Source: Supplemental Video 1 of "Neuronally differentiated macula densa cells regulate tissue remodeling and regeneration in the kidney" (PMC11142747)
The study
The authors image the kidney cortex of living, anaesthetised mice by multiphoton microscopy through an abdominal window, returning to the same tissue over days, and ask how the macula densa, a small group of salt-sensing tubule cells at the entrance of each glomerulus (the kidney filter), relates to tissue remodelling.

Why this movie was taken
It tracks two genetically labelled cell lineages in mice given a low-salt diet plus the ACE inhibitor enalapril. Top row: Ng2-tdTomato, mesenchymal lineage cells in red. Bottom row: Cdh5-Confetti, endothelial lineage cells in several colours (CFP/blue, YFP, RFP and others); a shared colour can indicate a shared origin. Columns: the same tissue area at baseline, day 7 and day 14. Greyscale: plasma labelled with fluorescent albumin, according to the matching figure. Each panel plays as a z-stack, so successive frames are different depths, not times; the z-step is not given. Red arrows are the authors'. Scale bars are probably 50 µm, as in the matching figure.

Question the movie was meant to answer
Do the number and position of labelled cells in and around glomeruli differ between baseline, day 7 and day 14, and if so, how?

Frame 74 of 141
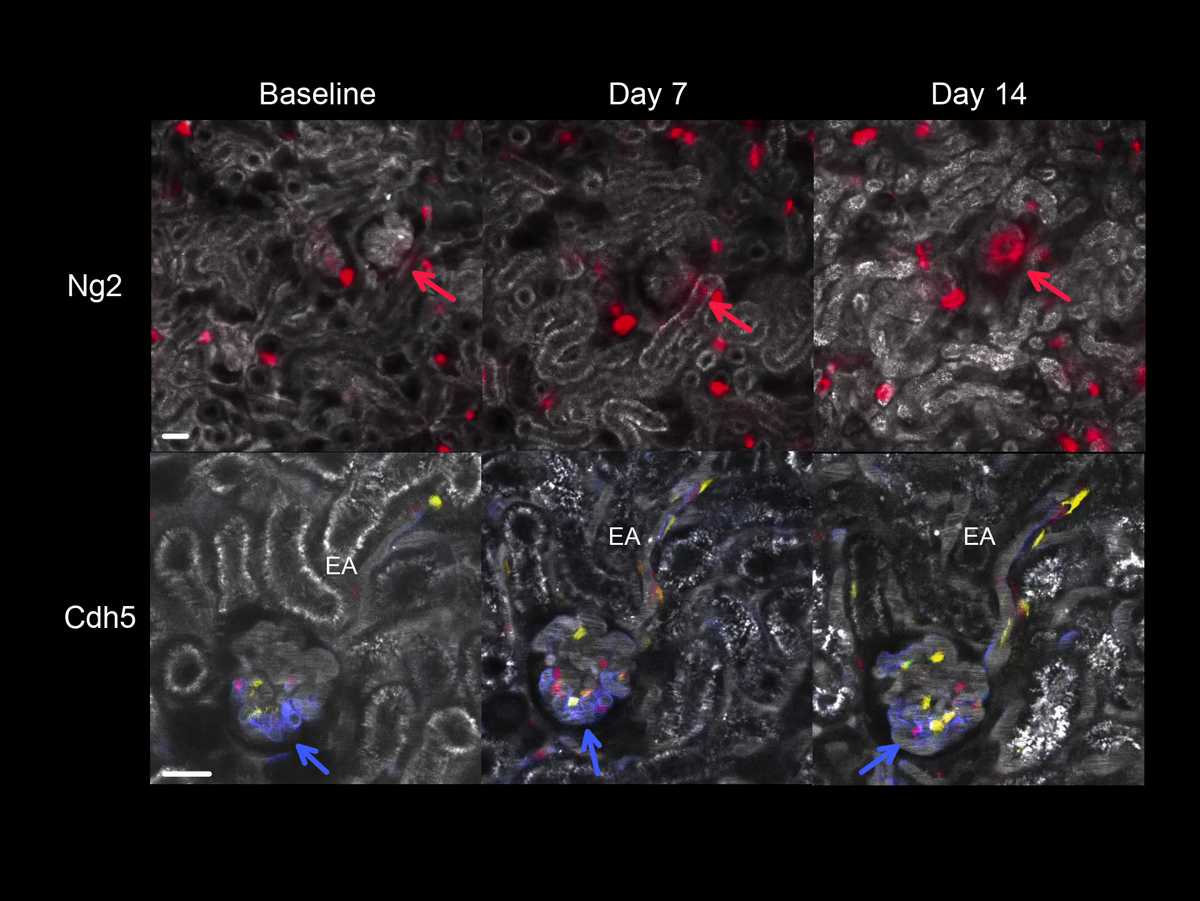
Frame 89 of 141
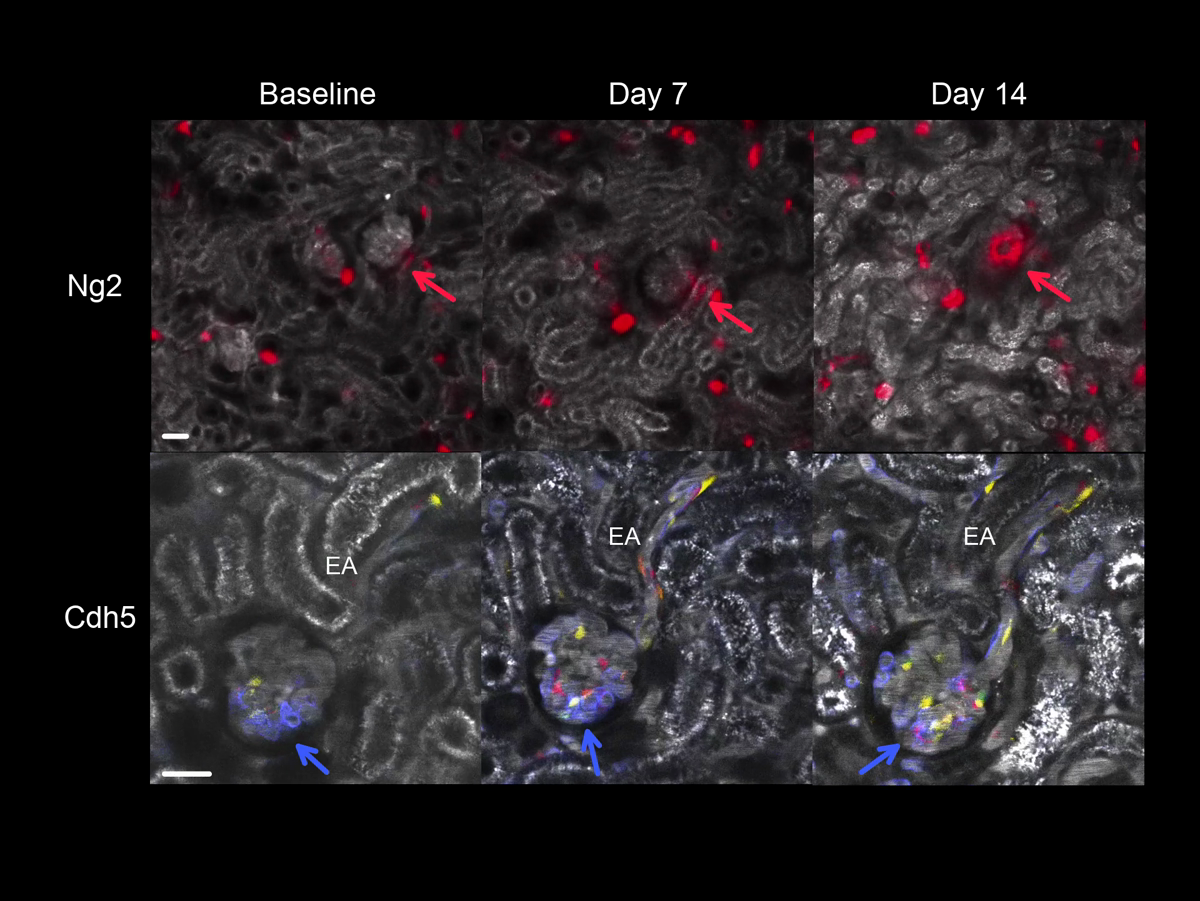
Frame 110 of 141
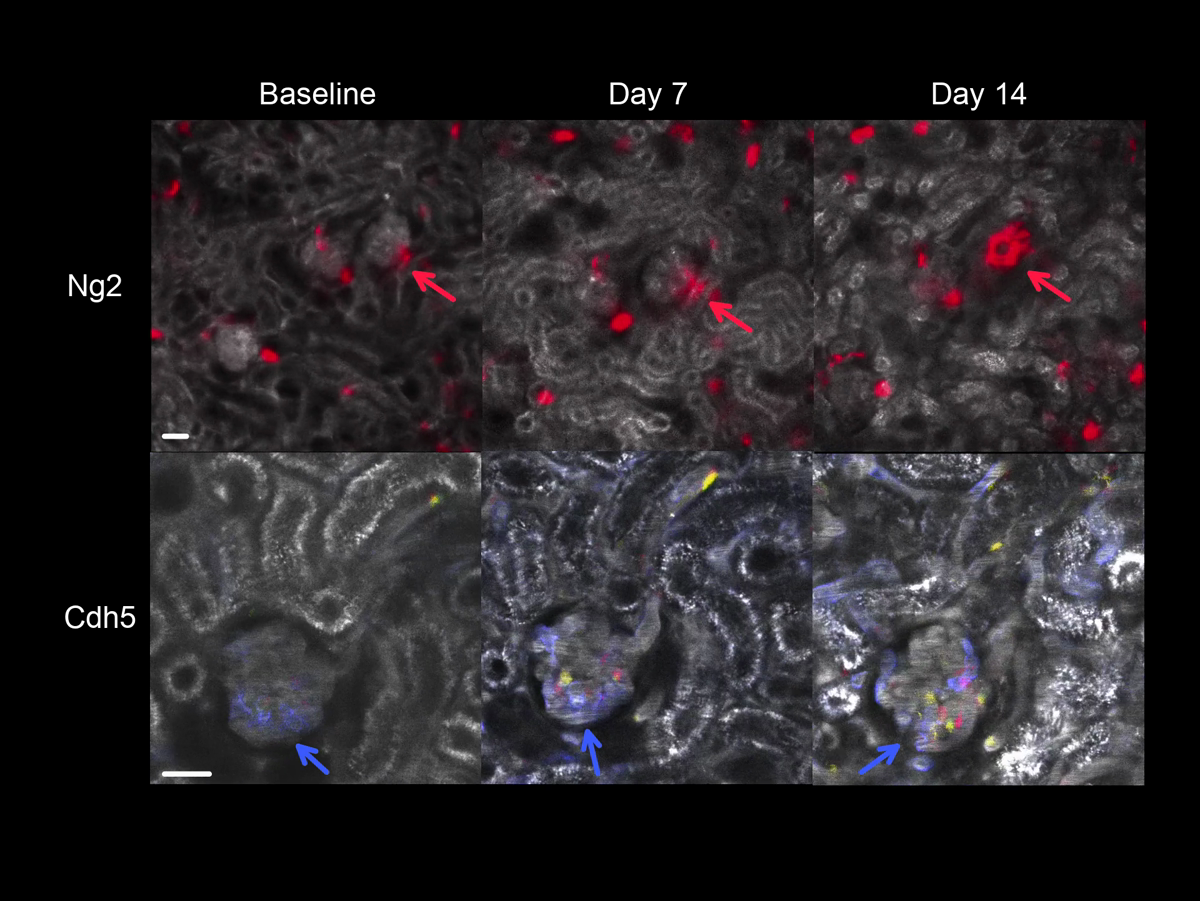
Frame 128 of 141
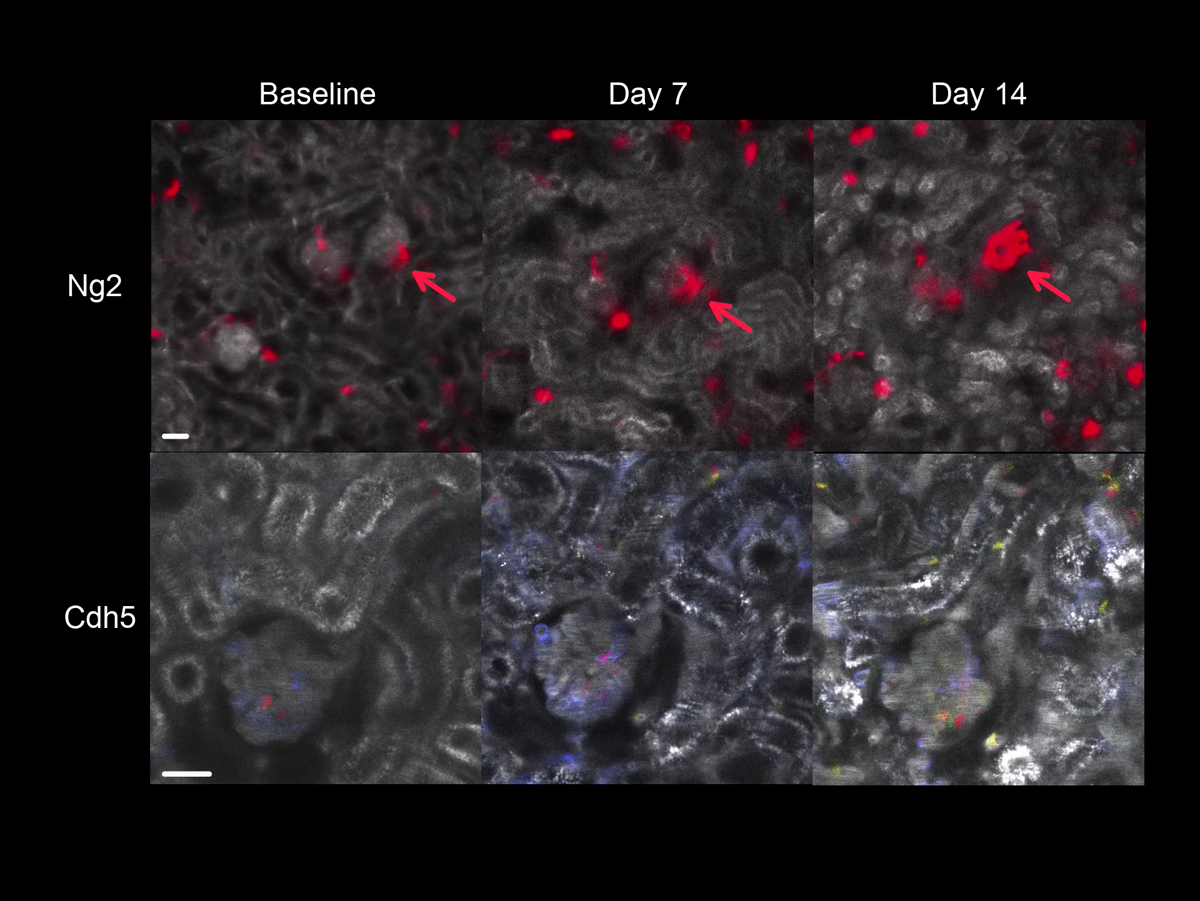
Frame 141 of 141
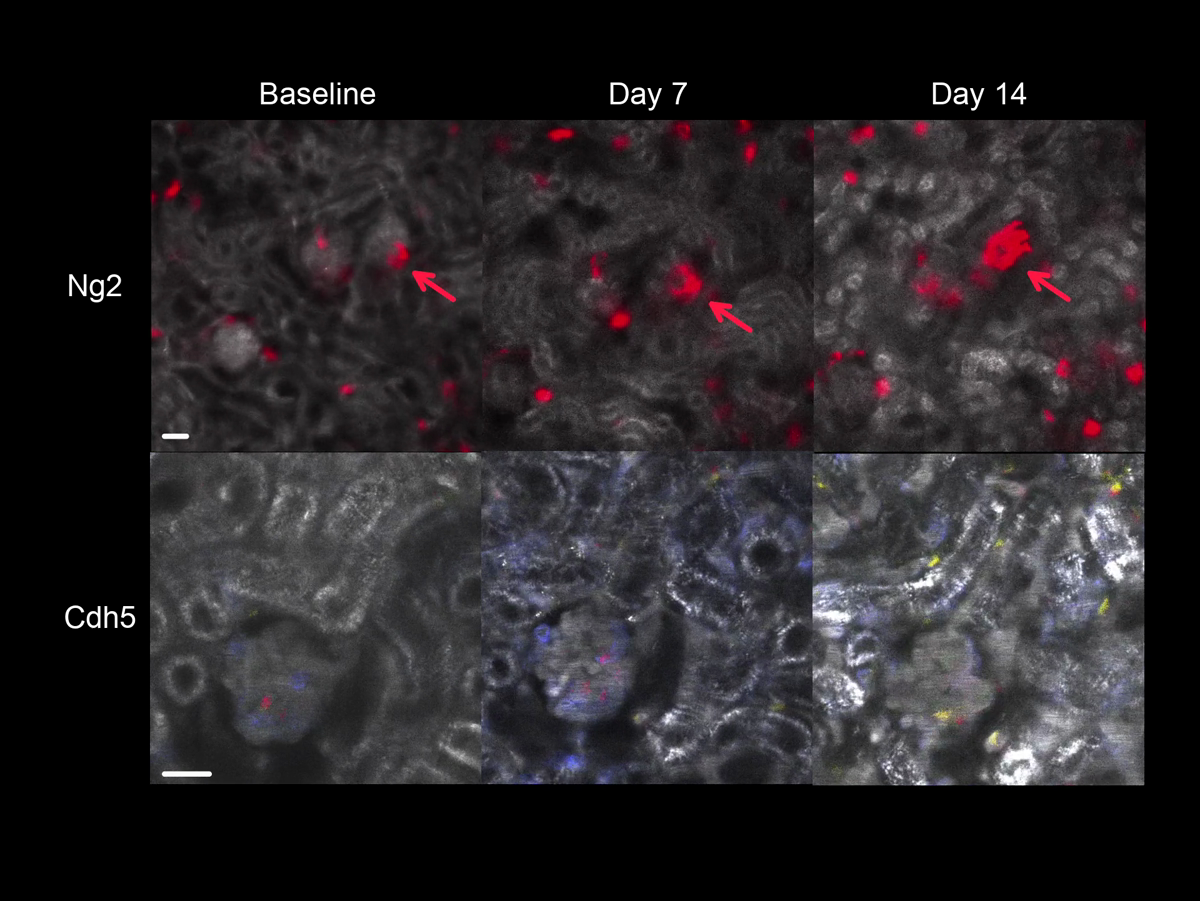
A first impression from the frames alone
A second glomerulus keeps its labelled cells outside the tuft on day 14. Seen: at baseline this tuft has a bright labelled body on one flank and a small labelled spot on the other side. On day 14 a tuft with a similarly placed flank body shows a labelled arc along its upper border, while its interior stays largely unlabelled. The displacement between days is similar to that of the arrowed tuft, so it is probably the same glomerulus. Inference: having labelled cells next to the tuft does not guarantee entry, so the response may vary between glomeruli within one field. The arc could be an arteriole curving around the tuft or cells along Bowman's capsule. This would be a within-animal comparison that the arrowed example hides.

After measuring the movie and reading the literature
One kidney filter stays unlabelled beside filling neighbours
In one mouse given a low-salt diet and enalapril, one of the three kidney filters in view showed no labelled cells inside its visible part on day 14, while the other two held more than at the start, although labelled cells lay just outside the empty one from the beginning.

Three limits come first. The lower half of the glomerulus in question is not in the file, there is no second Ng2 field or mouse, and blind matching does not prove its identity from baseline. Within those limits, one of the three tufts followed in this field is empty on day 14, while the other two hold more label than at baseline.

The lower-left glomerulus is recognised by three labelled features around it: a body on the left, an arc along the upper border and a bright body on the right. All three recur on day 7 and day 14 with similar spacing. Baseline and day 14 are aligned within about two slices.

Inside this tuft, no labelled area was found on any day at 19 slices below its top, wherever the circle was placed. On day 14 the same measurement gave 1.00 for the arrowed tuft and 0.65 for the middle one. The result holds at every threshold tried, and the middle tuft's label is a peak separate from the bright body beside it. Bright label next to the empty tuft in the same slices argues against lost light.

Several measurements go against a strong reading. The lower-left tuft has reached full width but has not begun to shrink at the end of the stack, so about its upper half was seen. The arrowed tuft starts above the stack, so its depth is underestimated, and at baseline its label too appears only deep. The middle tuft falls to zero on day 7, when the stack is shifted in depth. Deeper label remains possible.

The first reader's details need correcting. The arc exists at baseline and day 7, and is larger and shallower on day 14. The flank body lies in or on a tubule; the paper's staining shows a large tubule share among Ng2-lineage cells. It is poor evidence for a precursor that failed to enter.

The cause is untested. Chance labelling after one tamoxifen dose, a later start and a different local signal all fit.

The paper prints this field in Figure 1B, marks only the arrowed tuft, counts one or two glomeruli per animal and writes "in each nephron". In its treated section, Figure 1C, one of three circled glomeruli has label mainly at the edge. Entry in only a subset of glomeruli is known for renin-lineage cells after injury. What is left is a single-field example in another lineage, without injury.

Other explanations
1) Label lies deeper, at an unimaged vascular pole. For: LL comes into view at frame ~62 and its section has not begun to shrink at the end; the arrowed tuft's label at baseline and day 7 also appears only deep; the arrowed tuft's own top is above the stack, so its depth is underestimated. Against: on day 14 the arrowed tuft is filled at full-width sections (frames 62-86) and LL at full-width sections is empty. ~45% for some deep label; less for an equal fill.
2) Chance labelling: with one tamoxifen dose this tuft's precursors may never have been marked. For: single oral dose. Against: nothing in the movie separates it from biology. ~45% as cause, compatible with rival 1.
3) Different glomeruli. For: baseline blind matching near null. Against: arrangement kept on three days. ~10%.
4) Attenuation, display or ROI placement. Against: checks. <5% for the empty tuft; panel gain may explain part of the arc's brightening.
5) Arc is capsule cells rather than arteriole: undecided, ~35%.

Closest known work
Nearest: PMC5362207 (opened, passages). Same: serial intravital imaging of the same glomeruli through a window; labelled renin-lineage cells enter the tuft in a subset of glomeruli, and two neighbours are followed with different fates. Differs: renin lineage, podocyte injury.
PMC9550881 (opened, passages): only the niche of the injured glomerulus responds; notes focal and variable repair in antibody models. Differs: laser injury, renin lineage.
PMC11142747 (source, opened): same data, averaged.
PMC11142728 (commentary, opened, passages): no mention of variability found.
PMC8262275 (abstract only): serial Cdh5-Confetti imaging.
Left as new: uneven tuft labelling within one field for the Ng2 lineage under low salt plus enalapril without injury, in 1 of 3 tufts.

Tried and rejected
Blind matching from baseline stayed near its mirrored nulls; identity rests on hand-matched landmarks and local geometry. Day 7 is not used for the middle tuft because of its depth shift. Automatic outlining of the arrowed and middle tufts was unstable (diameters jump or vanish), so only LL's plateau from frame 73 is used; before that the outline catches other tissue. Arc growth is not claimed as a result. The flank body's radial profile did not separate lumen from wall; the tubule reading rests on images.

